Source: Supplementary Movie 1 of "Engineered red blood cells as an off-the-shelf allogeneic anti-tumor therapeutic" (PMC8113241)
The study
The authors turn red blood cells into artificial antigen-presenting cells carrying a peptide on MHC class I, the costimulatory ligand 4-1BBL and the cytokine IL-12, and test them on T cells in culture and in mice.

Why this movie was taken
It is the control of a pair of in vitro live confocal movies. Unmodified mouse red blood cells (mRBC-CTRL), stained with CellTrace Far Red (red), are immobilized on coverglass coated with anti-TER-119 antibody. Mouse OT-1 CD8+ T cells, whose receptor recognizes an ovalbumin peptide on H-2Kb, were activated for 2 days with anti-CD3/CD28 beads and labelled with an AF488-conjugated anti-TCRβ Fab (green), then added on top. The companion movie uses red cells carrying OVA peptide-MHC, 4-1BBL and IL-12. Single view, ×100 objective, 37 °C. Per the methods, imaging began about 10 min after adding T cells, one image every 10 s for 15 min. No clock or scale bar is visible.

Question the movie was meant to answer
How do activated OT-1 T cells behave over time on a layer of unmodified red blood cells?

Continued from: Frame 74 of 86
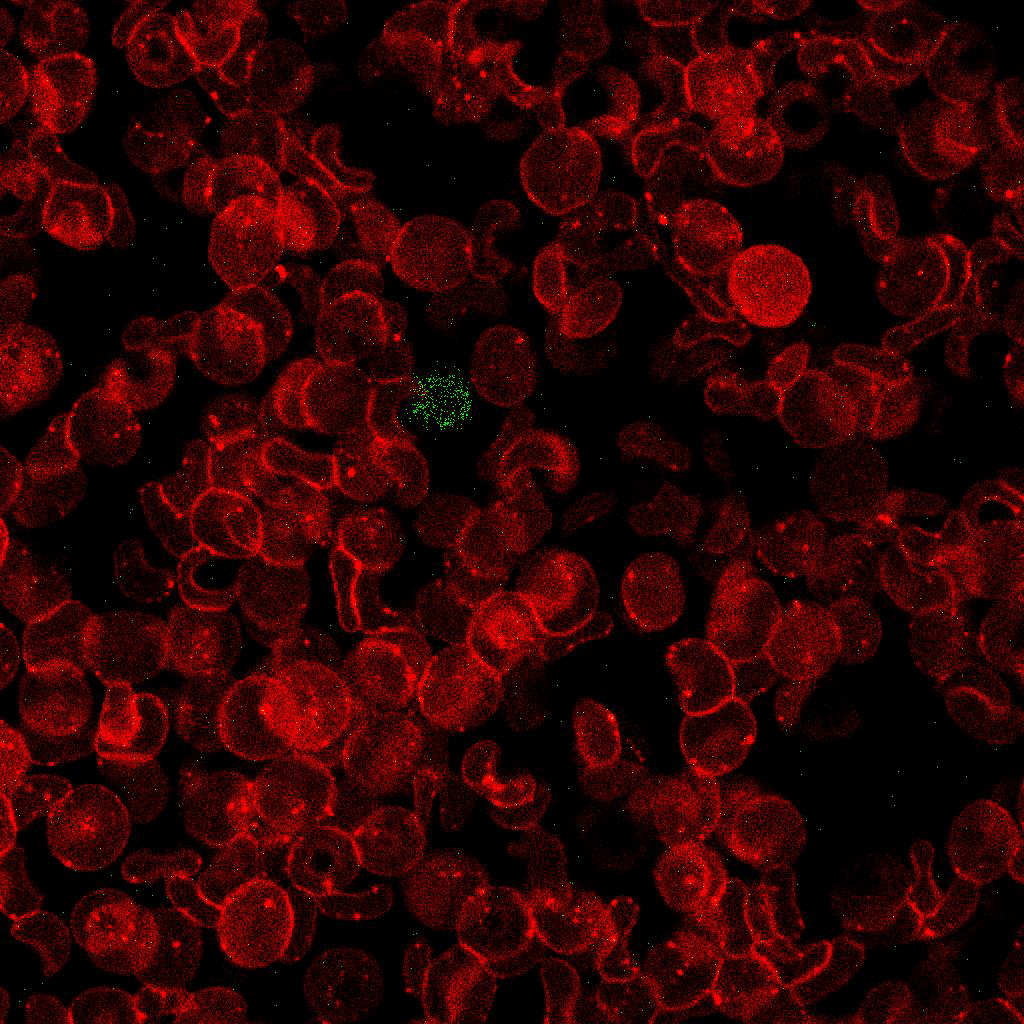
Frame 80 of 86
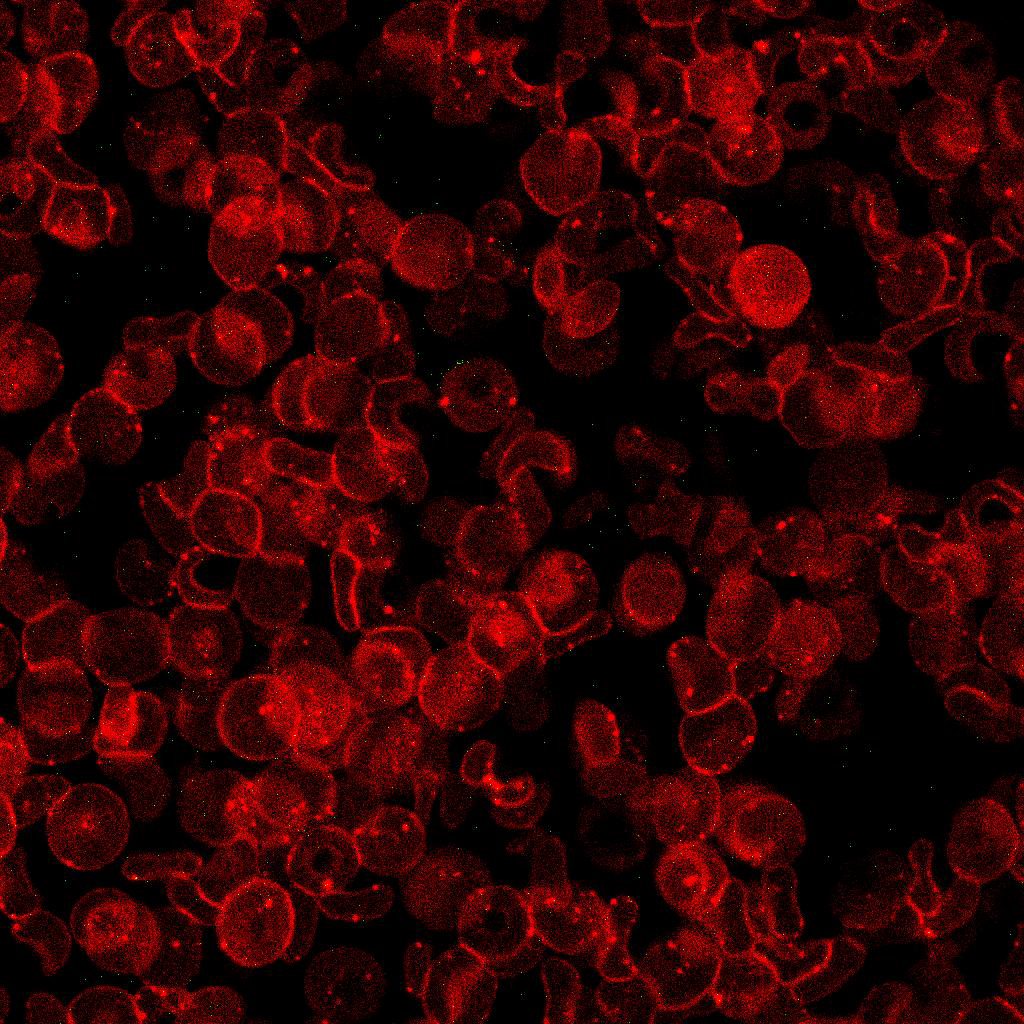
The T cell leaves the imaged plane without having settled onto a red cell. Its TCRβ speckle shrinks over 20 s as it drifts toward the cup-shaped red cell, ending as a small patch with one dense cluster beside that cell's hollow, and within another 10 s it is gone. Red-cell outlines drift in focus while it shrinks, which may speed the loss. But from 30 to 50 s the red layer again looks much as it did when the T cell was cut as a full ring, and the cell is still absent, so it has probably risen, sunk or moved away. The last cluster could be a membrane fold or recycling receptor, and it was seen too briefly to suggest engagement.

The formerly upright red cell moves about half its diameter into the vacated space, partly while TCRβ is shrinking and partly just after it disappears. It dims briefly before returning as a broad disc. It may be relaxing on its tether once the T cell no longer blocks it, although an unseen T cell could be pulling it. A thin arc of TCRβ puncta finally appears at its edge, perhaps the same T cell returning, but too sparse to call a contact.

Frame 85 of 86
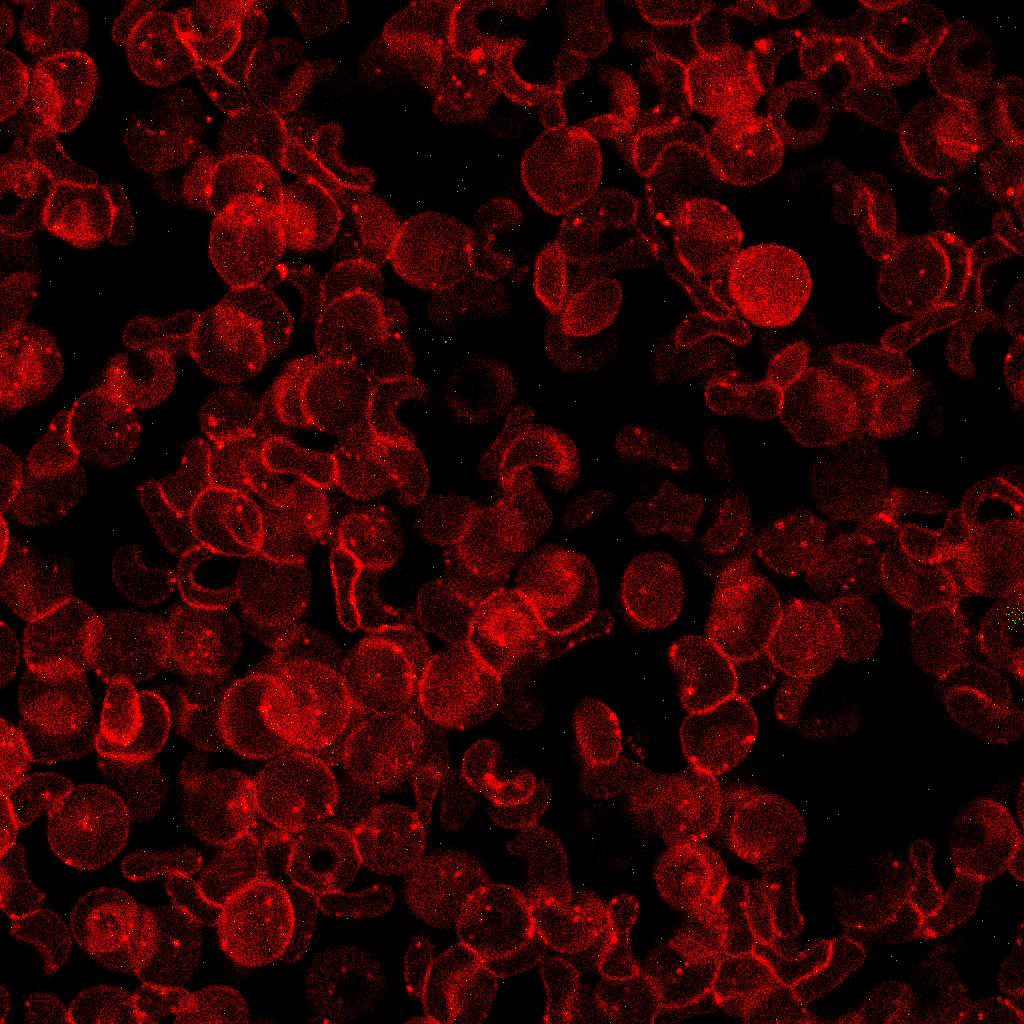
The T cell that left the plane does not re-establish a visible contact. The thin TCRβ arc at the displaced red cell's edge is lost within 10 s. When sparse puncta return near that cell at 40–50 s, they lie in the gap just beyond it and never form a ring or dense cluster. They may be the same T cell's surface grazing the section. The red cell dims strongly over the last 20 s, probably tipping or lifting on a loose tether, so its earlier movement still does not show pulling.

By the end, faint TCRβ speckle also appears in another gap, and a broader patch returns over the red cell at the field's edge where TCRβ has recurred for about 6 min. Other red-cell outlines change together, so a small focal shift may have revealed it. This T cell is probably staying above one red cell, but overlap in one section cannot establish contact.

While in the plane, for about 12 min, the one well-followed T cell probed repeatedly without a lasting synapse. That fits absent ligand, but contacts above or below remain untested.

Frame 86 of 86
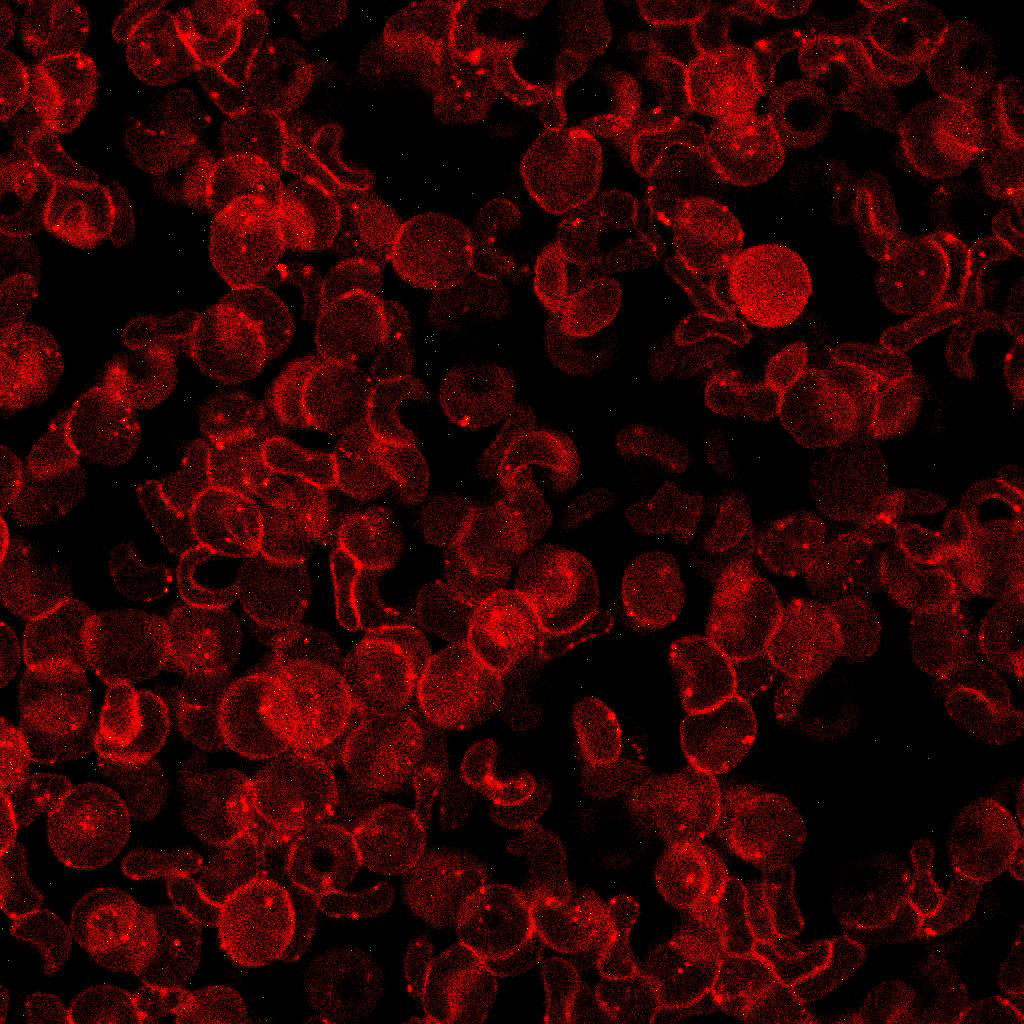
The T cells end the movie without a visible, established hold on a red cell. Within 10 s the broader TCRβ patch over the red cell at the field's edge disappears again. TCRβ has come and gone at that site for more than 6 min, so a T cell merely passing by is unlikely; it was probably lying above that red cell, its surface slipping in and out of the section. Whether it was attached cannot be judged in this plane. A few puncta remain in the gap beside the displaced red cell, too sparse to show whether the first T cell is still there.

The displaced red cell returns as a clearer disc in almost the same place, so its dimming was reversible. It probably rocked on its tether, which weakens the idea that it was lifting off. A small focal shift may contribute, since several other red cells change slightly.

Unmodified red cells therefore give no clear sign of capturing these activated T cells, consistent with missing ligand. One well-followed cell in one plane cannot by itself prove that cause.

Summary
An OT-1 T cell surveys neighbours by pushing out and withdrawing membrane; recognition of ovalbumin peptide on H-2Kb would normally stop it and gather its receptors at the contact. The unmodified red cells, tethered through TER-119, lack that added ligand. For about 12 min one T cell stayed largely in a single gap, ending about two-thirds of its diameter from its start by 11 min. Its TCRβ alternated between rings, speckle and brief clusters, while nubs and lobes usually lasted 10–20 s, probably through actin remodelling. The imaged plane drifted between about 1.5 and 7 min and again after 12 min, so some changes then are optical; from about 7.5 to 12 min it held steady, and protrusions continued. The cell became more polarized between about 8 and 11 min, with dense TCRβ opposite a tip facing a red cell. That tip retracted within 10 s. The cell left the section by 12 min 40 s and stayed absent when the plane returned. A second T cell appeared briefly beside a red-cell pair at about 6 and 9 min; from about 7.5 min TCRβ recurred over one red cell at the field's edge, probably a T cell lying above it.

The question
The well-followed OT-1 cell touches or approaches unmodified red cells but forms no visible lasting hold, flattened contact or sustained TCRβ cluster. Frame 39 shows it hollow beside red cells with scattered receptor in its protrusion; frame 67 shows a tip reaching a red cell while receptor is densest at the opposite pole. In the companion movie, one T cell keeps close borders with ligand-bearing red cells for all 14 min, and T cells in the section rise from one to at least five. Staying put alone does not separate the movies, since the control cell also stayed about 12 min; the persistent close borders do. The answer is partial: one field per condition and one plane, with contact untested for the T cell at the edge, and the companion red cells differ in three added ligands at once. Low migration also need not report missing antigen: in other T cells, prior receptor stimulation gives multiple protrusions, no stable uropod and poor migration for up to 2 hours (PMC2928276), and these cells had been activated with beads.

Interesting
First, TCRβ stayed on one side for longer, and shifted along the rim, between about 8 and 11 min, with short breaks. It could be a uropod-like pole or recycling receptor. The enrichment is clear, its cause uncertain; imaging a membrane dye, the centrosome and surface-only Fab in three dimensions would separate these.

Second, a few TCRβ puncta bridged the gap to the upright red cell at 11 min, and that cell later moved into the vacated space; a similar line of puncta linked the second T cell to a red cell at 9 min 20 s. A thin membrane tether might have pulled the first red cell, but passive rocking is equally plausible. My confidence is low; integrin blockade, fixed T cells and volumetric imaging would test it.

Third, even at its widest, the T cell's ring was only about 10–25% wider than neighbouring red discs, although T cells two days after activation are usually larger blasts, and the companion movie's well-seen T cell is clearly broader than the red cells around it. It may be weakly activated, or simply not spread. My confidence is low to moderate; measuring cell volume with CD25 and CD69 would test whether the cells here were fully activated.

